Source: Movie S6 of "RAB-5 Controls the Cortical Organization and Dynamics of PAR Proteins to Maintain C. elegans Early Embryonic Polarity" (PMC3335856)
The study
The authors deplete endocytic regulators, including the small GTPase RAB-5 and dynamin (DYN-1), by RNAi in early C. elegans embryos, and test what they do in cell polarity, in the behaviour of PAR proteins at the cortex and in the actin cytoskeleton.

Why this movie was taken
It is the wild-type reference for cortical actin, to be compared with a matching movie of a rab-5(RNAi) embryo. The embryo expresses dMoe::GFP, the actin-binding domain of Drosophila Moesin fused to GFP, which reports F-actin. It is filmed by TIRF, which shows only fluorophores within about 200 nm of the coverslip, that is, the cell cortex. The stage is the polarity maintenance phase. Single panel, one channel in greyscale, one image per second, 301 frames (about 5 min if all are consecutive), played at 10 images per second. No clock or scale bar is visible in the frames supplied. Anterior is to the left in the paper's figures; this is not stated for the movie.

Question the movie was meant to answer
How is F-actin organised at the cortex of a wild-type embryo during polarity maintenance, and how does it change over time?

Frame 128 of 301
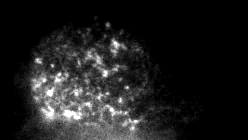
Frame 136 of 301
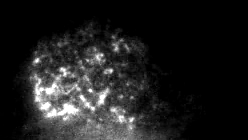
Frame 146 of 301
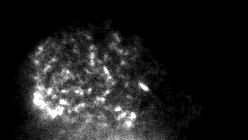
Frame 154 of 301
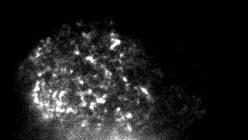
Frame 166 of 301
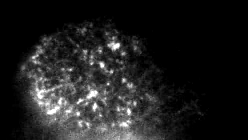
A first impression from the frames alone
A single bright actin rod appears outside the cap and moves posteriorly along its own axis. Seen: in cortex with little F-actin, a compact straight rod appears, stays bright for about 20 s and creeps along its long axis. A fainter curved extension leads (frames 146, 154, 155) and the rear follows, until only a remnant is left (163, 166). It is the only strong posterior structure in the movie, and no cap mesh visibly feeds it. Known: zygote filopodia carry the formin CYK-1 at their tips and travel beneath the eggshell (PMC6679585). Inference: it is formin-driven growth with loss behind, a filopodium lying flat, or an actin comet behind a vesicle or organelle. The comet has not been considered in the notes, and it matters in a study of endocytic regulators. It lies near the contact margin, so a bundle sinking through the TIRF field remains possible.

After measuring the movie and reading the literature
A moving actin rod at the cap's edge
In one normal worm embryo a single bright actin rod forms at the back edge of the actin-rich cap, lengthens at its front and about eight seconds later starts to shorten from its rear, creeping a few micrometres in 20 seconds, which fits the actin comets and filopodia already known in this embryo.

One rod in one wild-type embryo is the whole sample, and no marker in the movie can name its mechanism.

The rod itself is real. At the posterior margin of the actin cap a hazy spot (frames 139-140) becomes a bright straight rod by frame 142 and fades by 165. Its front advances first: it has moved 4 px by frame 146, the rear only by 154-155, at all seven thresholds tried. At one threshold the fits over frames 142-161 are 0.81 px/s (front) and 0.67 px/s (rear). The early rear is slow (0.18-0.54 px/s), not still, and the core saturates for ten frames. The surrounding mesh drifts only 0.1-0.17 px/s, so flow does not carry the rod. Of 69 elongated tracks it moves farthest along its own axis, 14.9 px against 8.6.

Two details need correcting. The rod sits on the fading edge of the cap rather than in bare posterior cortex, and bright foci occupy nearly the same place in frames 224-250. The faint leading extension is real.

With about 0.24 um/px, inferred from the Fig 5B bar, the rod moves near 0.18 um/s. PMC2323969 described F-actin comets in the same kind of GFP::moesin embryo, also near the cortex, without consistent direction, at 0.22+/-0.10 um/s and most numerous near prometaphase. PMC6679585 described comet-like filopodia, tipped with the formin CYK-1 and pressed beneath the eggshell, peaking after maintenance begins. The rod fits either. The comet idea is therefore not new.

Several results go against a simple comet. After frame 150 the leading end is the dimmer one, and no second rod moves this far in S6 or S7. The dim front could mean a filopodium, or a rod whose front dips from the coverslip. A depth change of the whole patch is unlikely, because nearby mesh does not brighten and fade with the rod; the rod tilting alone remains possible at about 15%.

In the rab-5(RNAi) movie the longest-lived isolated rod stays in place. One embryo of each kind says nothing about frequency or RAB-5, and PMC2323969 reports that comets differ from an early endosome marker.

The source paper neither mentions nor shows the rod. This is a clean single example of a described structure; only its front and rear timing at one-second resolution adds detail.

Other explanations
1. Rod or bundle tilting or sinking through the TIRF field: about 15%. Test run: the nearby mesh does not brighten and fade with the rod (r = -0.33 to 0.03 detrended in four flanking boxes, 0.22 in a wider ring; rod signal 146, 7990, 210 before, during and after), and width stays 3-4 px in frames 140-164. This counts against the whole patch moving in depth, but not against the rod alone tilting; constant width does not exclude it, since TIRF depth changes brightness more than blur. For it: wide haze at 139 (7 px), dim front after 150, contact margin.
2. Cortical bundle growing and shortening within the cap-edge mesh: about 13%. For: other filaments here form or lengthen in place. Against: none moves as far along its axis.
3. Advection by cortical flow: under 2%.
4. Compression, saturation or splice artefact: under 1%.
5. RAB-5 endosome with an actin tail: no evidence; PMC2323969 says comets differ from an early endosome marker in path and speed.

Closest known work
Nearest: PMC2323969 (opened). Same: F-actin comets in the GFP::MOE one-cell embryo, in cytoplasm and near the cortex, 0.22+/-0.10 um/s, numbers dependent on ARX-1, CDC-42 and PFN-1. Differs: 3D projections at 6 s intervals, not TIRF at 1 s; front and rear not tracked separately in the passages read.
PMC6679585 (opened). Same: comet-like, CYK-1-tipped, actin-filled filopodia pressed under the eggshell, moving processively, peaking after maintenance begins; also posterior filopodia and cytoplasmic comets. Differs: LifeAct and membrane markers; its velocity value is in a figure I could not read.
PMC13630317 and PMC7279410: title and opening only.
Left as new: only the separate front and rear timing of one rod.

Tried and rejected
Carriage by local flow; repeated frames; depth change of the whole patch; dependence on one brightness threshold. Detector for similar rods in S6, S7 and S2: it ranks the seen rod first in S6 and finds no equal elsewhere. My first peak tracker used a wrong window because the supplied montage is not on the movie's pixel grid; those coordinates are discarded. Scale from Movie S3's '5 um' bar (41 px) rejected: it gives an embryo about half the real size.

